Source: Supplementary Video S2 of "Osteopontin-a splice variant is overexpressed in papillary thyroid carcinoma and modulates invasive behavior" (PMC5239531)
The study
The authors measure osteopontin and its three splice variants (OPNa, OPNb, OPNc) in thyroid tumour tissue and cell lines, then stably overexpress each variant in two thyroid cancer lines, c643 and 8505c, and test growth, migration, motility and invasion.

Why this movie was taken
It is a representative field from the single-cell motility assay. 8505c cells, most likely carrying the empty pCR3.1 vector (EV), were plated sparsely in a µ-Slide 4 Well Ph+ and filmed by time-lapse; individual cells were tracked in ImageJ. Single panel, grey transmitted-light image, no fluorescent marker mentioned. The printed clock runs from 00:00:00 to about 06:00:17 over 73 frames, about 5 min apart if evenly spaced; the paper describes 12 h of monitoring. No scale bar is given.

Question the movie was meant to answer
How much do individual 8505c cells move over several hours in this condition, for comparison with cells carrying other constructs?

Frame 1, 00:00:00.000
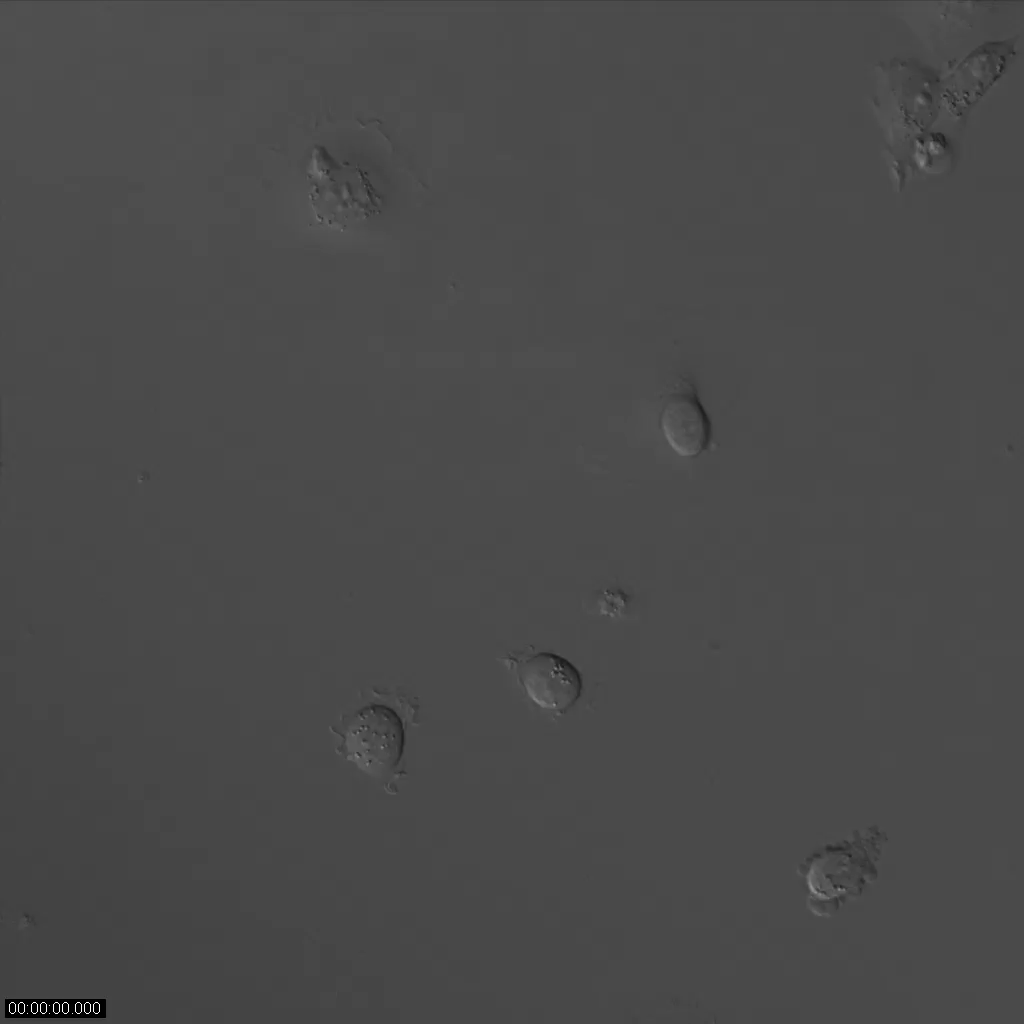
These are 8505c cells, a line from anaplastic thyroid carcinoma, probably carrying only empty vector and plated sparsely enough that most must move without neighbours to guide them. In adherent cells like these, actin polymerisation pushes a thin lamella forward, integrins anchor it to the substrate, and myosin contraction brings up the body and releases the rear. Osteopontin, a secreted ligand for integrins and CD44, could tune that cycle. The test here is how far single cells travel with whatever osteopontin they make themselves, as a baseline for cells overexpressing its variants.

At the start the cells differ in how far they have spread. The uppermost isolated cell is well spread, its granular centre surrounded by a broad, faint lamella with a ruffled edge. The two central cells have compact, domed bodies and put out short ruffles on several sides, so neither has an obvious single front. A separate granular body, about half as wide as a rounded cell, lies near the right one; it could be a cell fragment or a small dying cell. The lowest isolated cell is rounded and already carries smooth, bulging blebs. The smooth oval cell shows little protrusion and could be poorly attached, retracted or rounding for mitosis; one frame cannot say. At the corner, a small group is in contact, so its members may move differently from the isolated cells. The granules are probably vesicles or lipid droplets. Motility itself cannot yet be judged.

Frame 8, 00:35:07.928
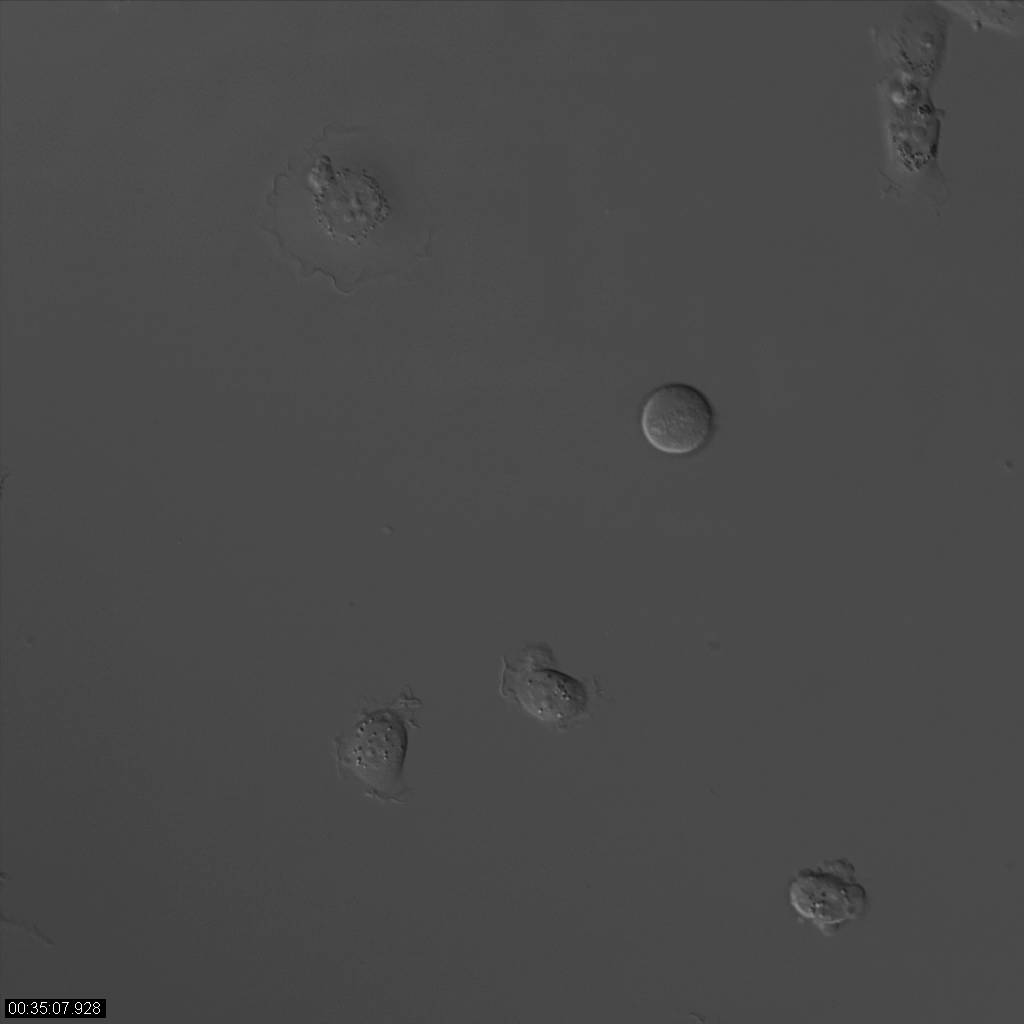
The smooth oval cell has probably entered mitosis: between about 10 and 20 minutes it lost its faint surrounding lamella and became a smooth sphere, which has held its shape and place since. In other cultured cells, CDK1–cyclin B1 drives the disassembly of integrin adhesions [PMC9106588] while RhoA-driven myosin stiffens the cortex and osmotic pressure rounds the cell. The absence of blebs argues against apoptosis. Of the earlier options, simple detachment remains possible until it divides, but while round it is not crawling.

The uppermost cell shows that protrusion need not produce travel. Its lamella, first seen mainly on the upper side, expanded below and then to the left into a broad ruffled skirt, yet its granular body barely moved. Probably no single front has won. The two central cells likewise keep ruffling with little displacement. The small granular body, pushing out a clear bleb now on one side and now on the other, closed on the right central cell and by 25 to 30 minutes had docked on its upper edge, where it now looks like a knob. The lowest cell keeps blebbing.

Real travel is at the corner: the outer member of the group crawled more than one body width around and beneath its neighbour in 35 minutes, leaving the two as an elongated stack.

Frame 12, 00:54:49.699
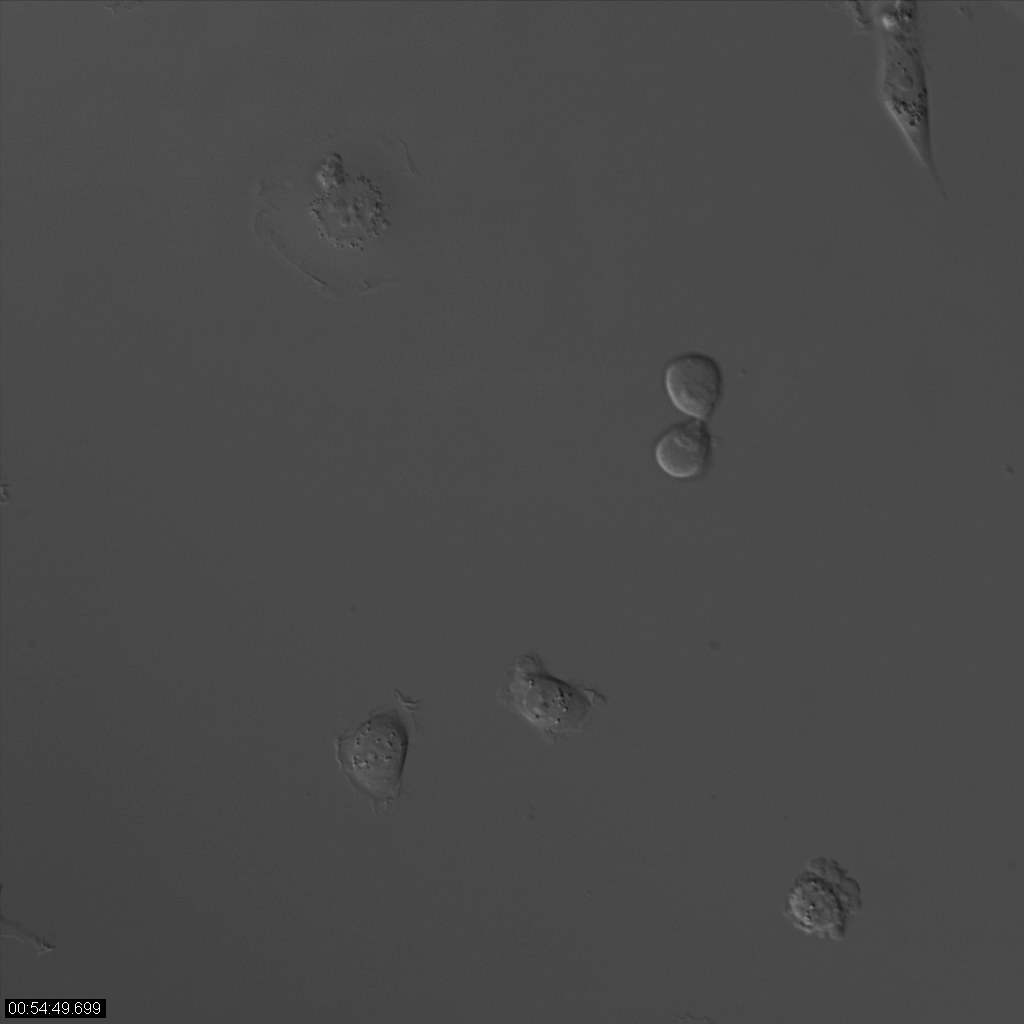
The round cell has divided, which confirms mitosis and rules out simple detachment. A band, probably the metaphase chromosomes, lay across its middle by about 40 to 45 minutes. By 50 minutes the cell had lengthened perpendicular to that band, with two separated bands near its poles and a slight waist, as expected in anaphase. Five minutes later only a narrow neck joined two rounded daughters. In other animal cells, cohesin cleavage frees the chromatids, and spindle signals activate RhoA to build the actomyosin ring that closes the furrow. The daughters' separation is division, not migration.

The lower cell of the corner stack has polarised and is migrating: its broad lower lamella collapsed into a tapered tail, so that end is now probably the rear, and from about 45 minutes its body moved upward by about one body width in ten minutes. That is the fastest crawling so far.

The lowest isolated cell now carries blebs around most of its margin rather than mainly at two sites; stress, early death or weak adhesion are possible. The two central cells and the uppermost cell still barely travel.

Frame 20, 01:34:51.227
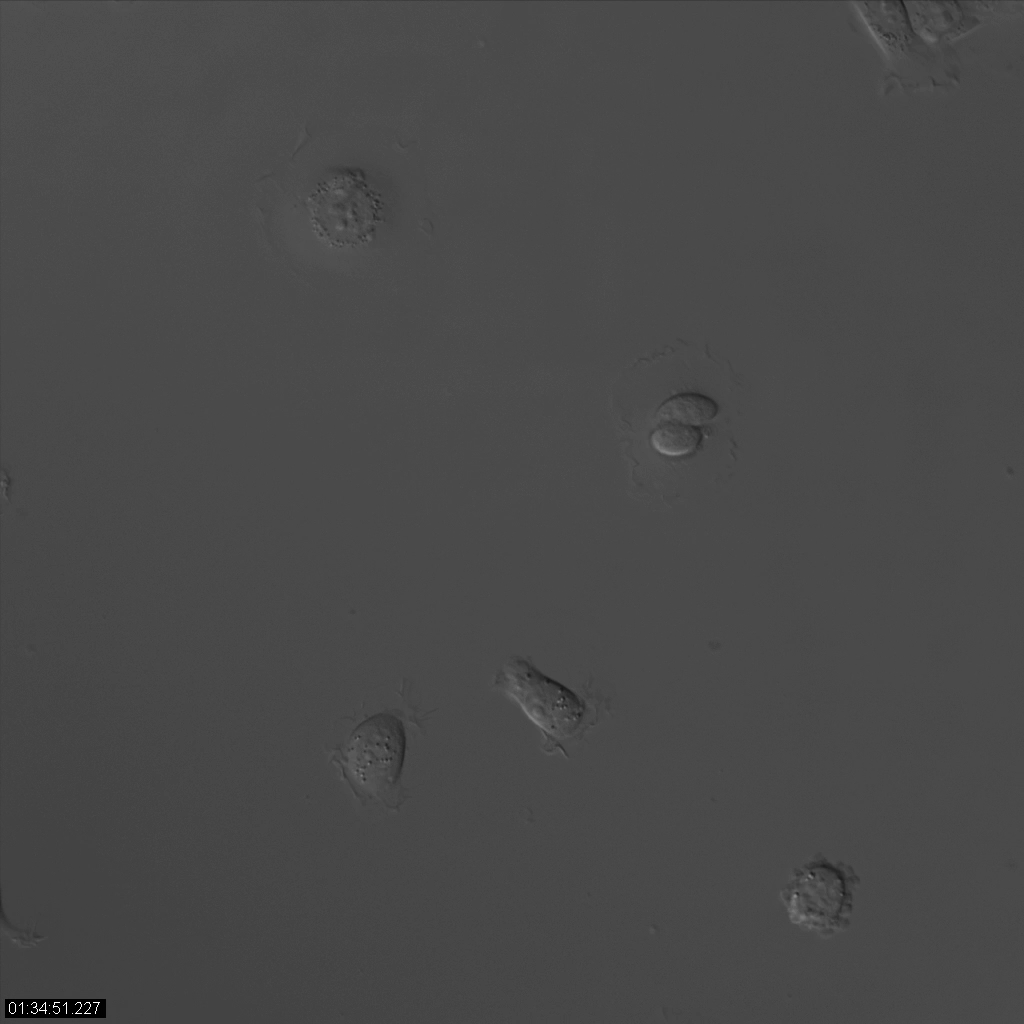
The daughters are re-adhering and spreading, as cells do when falling Cdk1 activity lets integrin adhesions and Rac-driven actin sheets return. The lower daughter briefly buckled into two lobes at about 60 minutes, probably from uneven cortical tension. By 70 minutes both bodies had drawn back together with a faint lamella around them, and by 95 minutes a broad, ruffled sheet encircles two flattened ovals. Spreading is thus quick, but outward on all sides, without travel. The daughters may still share a midbody bridge: tiny bodies sit at the side of the cleft where their neck was. The apparently continuous sheet also leaves furrow regression into one binucleate cell possible, so division is sure for chromosome segregation but not yet for final separation.

The tapered corner cell kept its pace, withdrew its tail and left view upward by about 80 minutes, supporting that end as its rear. It covered about two body widths between 45 and 70 minutes, so these cells can crawl quickly once polarised. Ruffling cells then appeared there, of uncertain identity.

The lowest cell still bears small, round blebs all round its margin but stays intact. The right central cell has elongated toward the docked granular body but ruffles at both ends, so it stays put.

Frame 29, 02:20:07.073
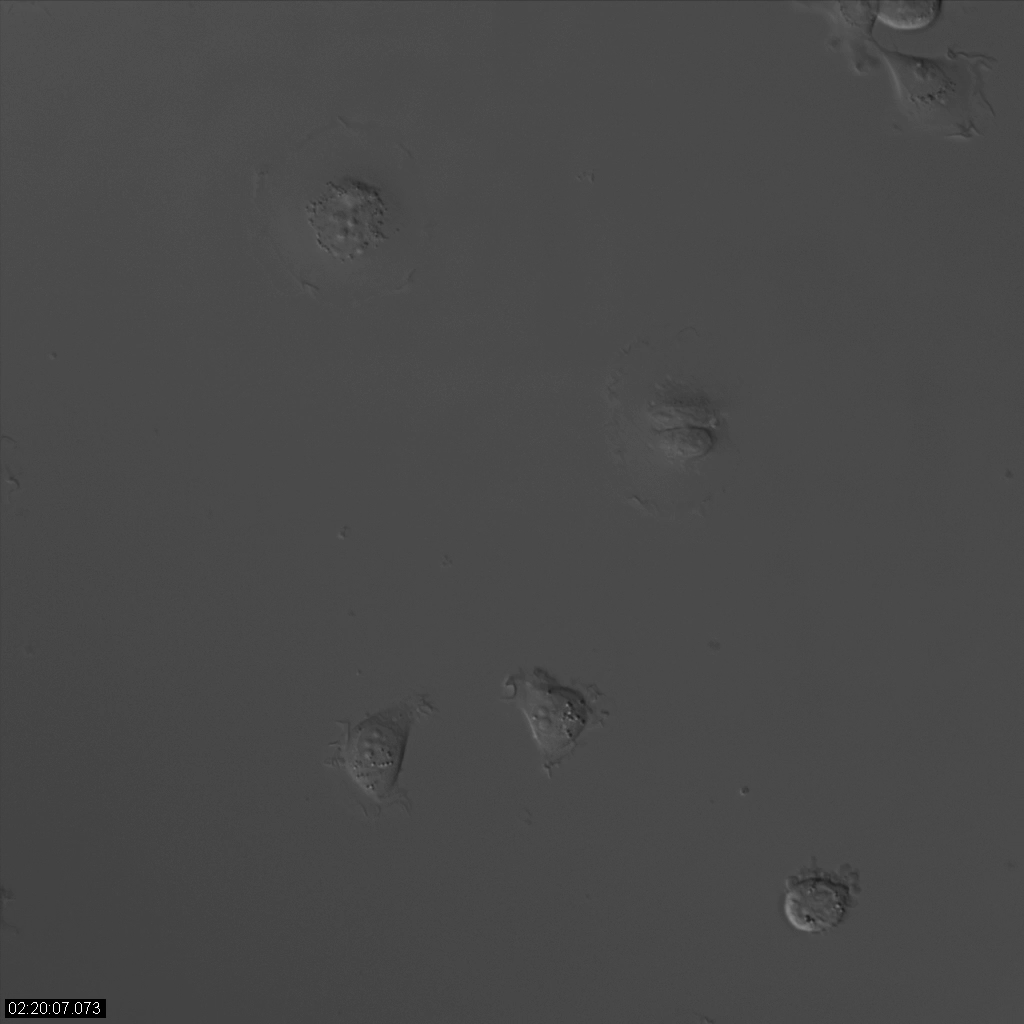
A second corner cell now migrates clearly: it has crawled out from its neighbours, advancing about one body width in 45 minutes, slower than the cell that left earlier. A broad ruffled lamella leads, the granular body follows, and a narrow tail still reaches back to the group. Contact may bias its direction, since in other cells Rac activity is often suppressed at contacts and protrusion favoured at the free edge. Behind it, another neighbour has drawn up into a large, smooth-edged dome since about 115 minutes; contraction or mitotic rounding are both possible.

The right central cell instead contracted and respread in place. It drew its elongated body together, and by 120 to 125 minutes was a sphere with the docked granular body bulging from its edge; about five minutes later it had flattened, now ruffling at three corners. Actomyosin tension probably briefly outweighed adhesion. Its nucleus stayed visible and it respread at once, which argues against mitosis.

The daughters have flattened further, with a cleft persisting between their bodies; this favours two cells, though completed abscission remains unproven. The lowest cell now blebs mainly from its upper side but has not travelled, so asymmetry alone is not enough.

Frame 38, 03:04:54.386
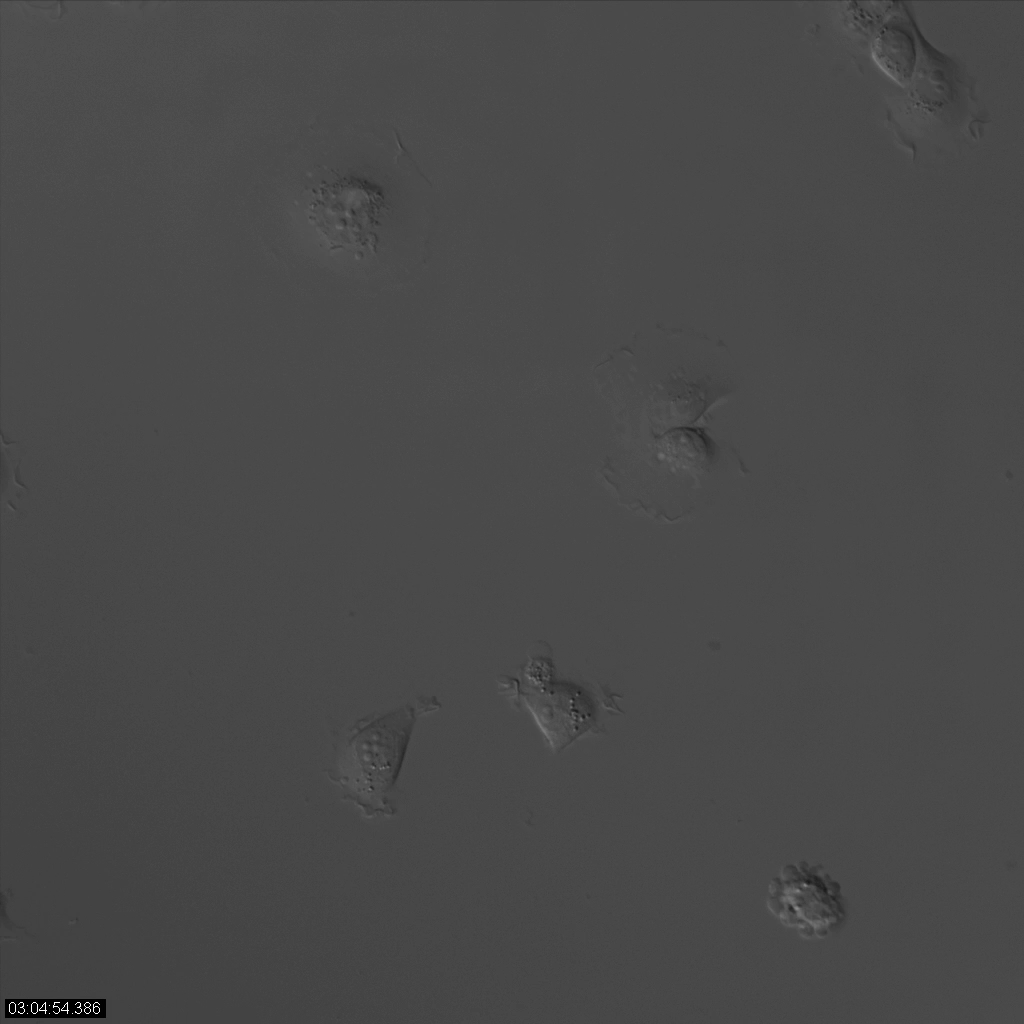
The right central cell's 'knob' is the granular body that docked early on, not cytoplasm squeezed from the cell. By about 165 minutes it had lifted clear as a separate ball packed with granules, with a gap between it and the cell; five minutes later it was pressed against the cell again, and it now sits there extending a clear bleb of its own. So the two adhere, loosely and reversibly, without having merged. The cell itself shows concave edges between anchored corners, which suggest tension, without travel.

The lowest cell is again blebbing around its whole margin. Its blebs, for a while mostly on the upper side, spread from about 150 minutes and became closely packed rounded lobes by 185. In other cells, blebs form when myosin-driven pressure pushes membrane off a weak cortex [PMC3989058]. Poor adhesion or early apoptosis could do this, but the cell has blebbed since the start and has not fragmented.

Between the daughters, the cleft has opened into a notch at one side, favouring separate cells, although their sheet still looks continuous opposite.

The corner leader's front advanced only slightly and its body has nearly stalled. A smooth neighbour, of uncertain identity, now lies alongside, and a cell with coarse granules has spread just behind.

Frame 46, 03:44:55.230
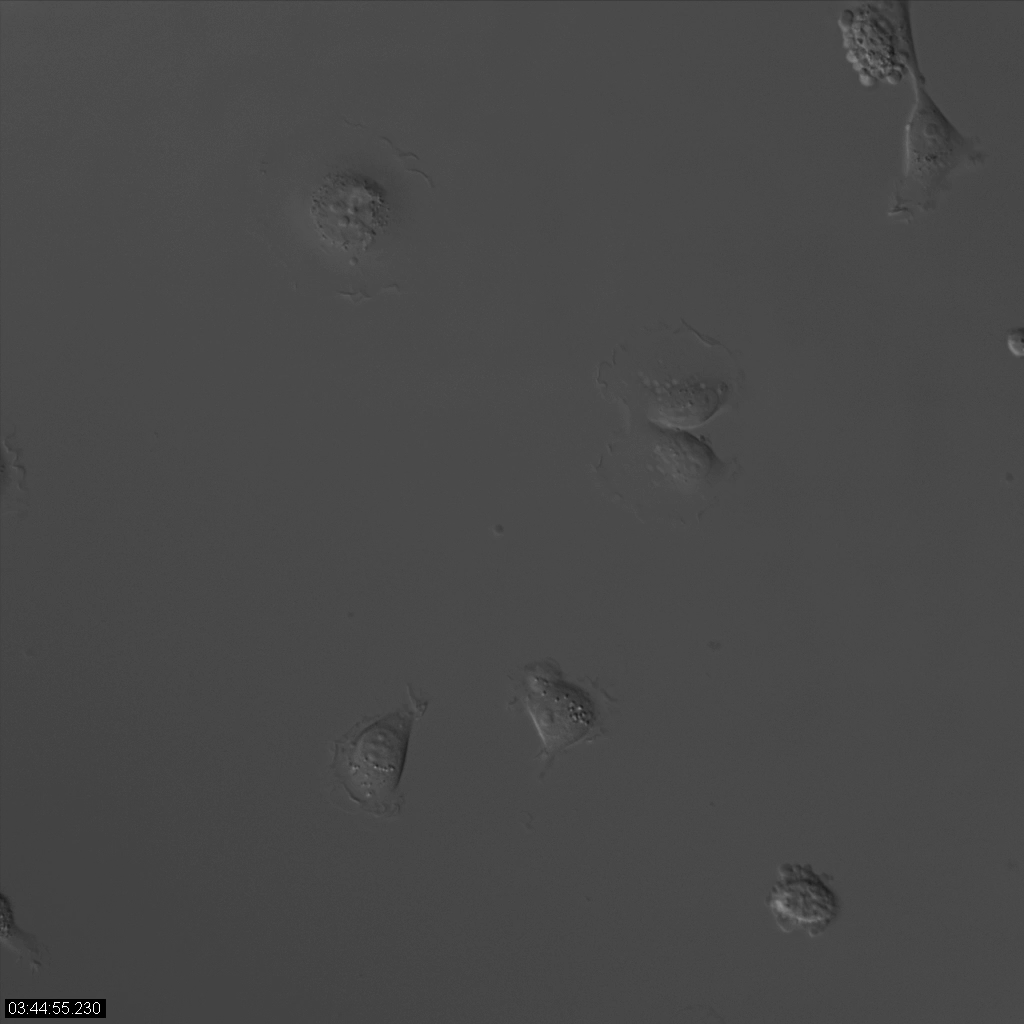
The corner leader has resumed crawling. Its body advanced roughly one body width behind a ruffled front, while its rear drew into a long, thin tail still reaching the group. The front narrowed and its sides straightened after about 210 minutes, suggesting myosin tension between the advancing front and a slowly releasing rear.

Its coarsely granular neighbour, not the smooth one beside it, rounded up and became covered in blebs between about 210 and 220 minutes. Such abrupt onset suggests a contractile surge or early apoptosis; the lowest cell, still blebbing in place without fragmenting, shows that blebbing alone does not establish death.

The daughters' bodies are now separated by a clearer cleft, with their lamellae notched on the previously continuous side too. This makes furrow regression unlikely, though a thin bridge could persist. A tiny dark body rides the lower daughter's flank near the notch.

The granular body has flattened against the right central cell into a smoother bulge, most of its granules no longer in sight, but its outline persists. The right central cell, its left neighbour and the uppermost cell still remodel their edges with little travel.

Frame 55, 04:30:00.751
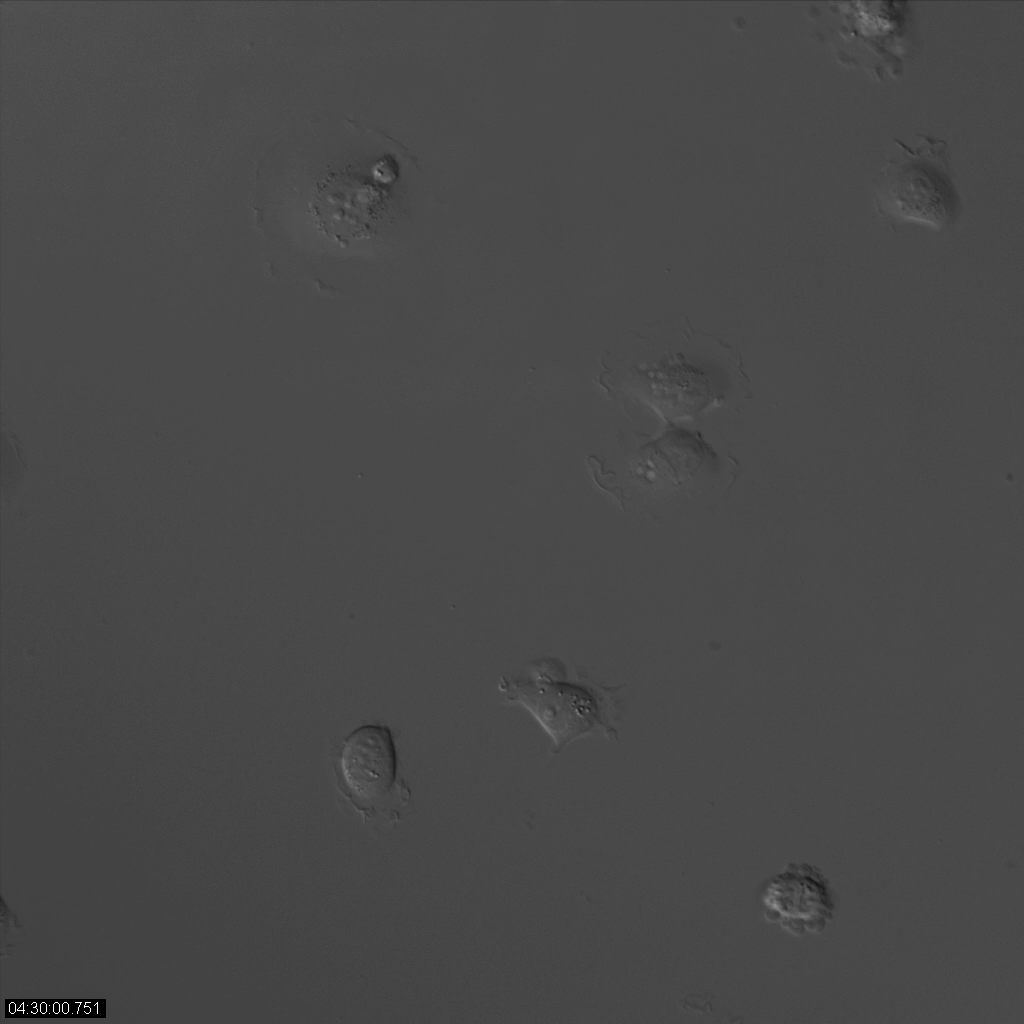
The corner leader has broken free of its group. For about 25 minutes it crept on behind a ruffled front with its tail taut; between about 250 and 255 minutes the tail let go and the body sprang into a compact dome. Actomyosin tension probably finally exceeded adhesion at the rear, and the stored tension recoiled. Release did not speed it onward: by 270 minutes ruffles have moved to its former rear and the old front is smooth. Losing the tail probably erased its polarity, though a true reversal of travel is not yet shown. Its blebbing neighbour has begun to extend ruffles along its margin again, which argues against death.

The daughters have drawn apart into an hourglass with a narrow waist and concave edges, so a strand under tension, either an unsevered midbody bridge or cell–cell adhesion, still joins them. The tiny dark body sits beside this waist, on the lower daughter, rather than on it.

A small round body of unknown identity, arriving too fast to crawl, drifted in and lodged on or beside the uppermost cell by 250 minutes. On the right central cell, the docked granular body lifted off at about 240 minutes and settled back by 250. The left central cell withdrew its tapered tip with little travel. The lowest cell still blebs without fragmenting.

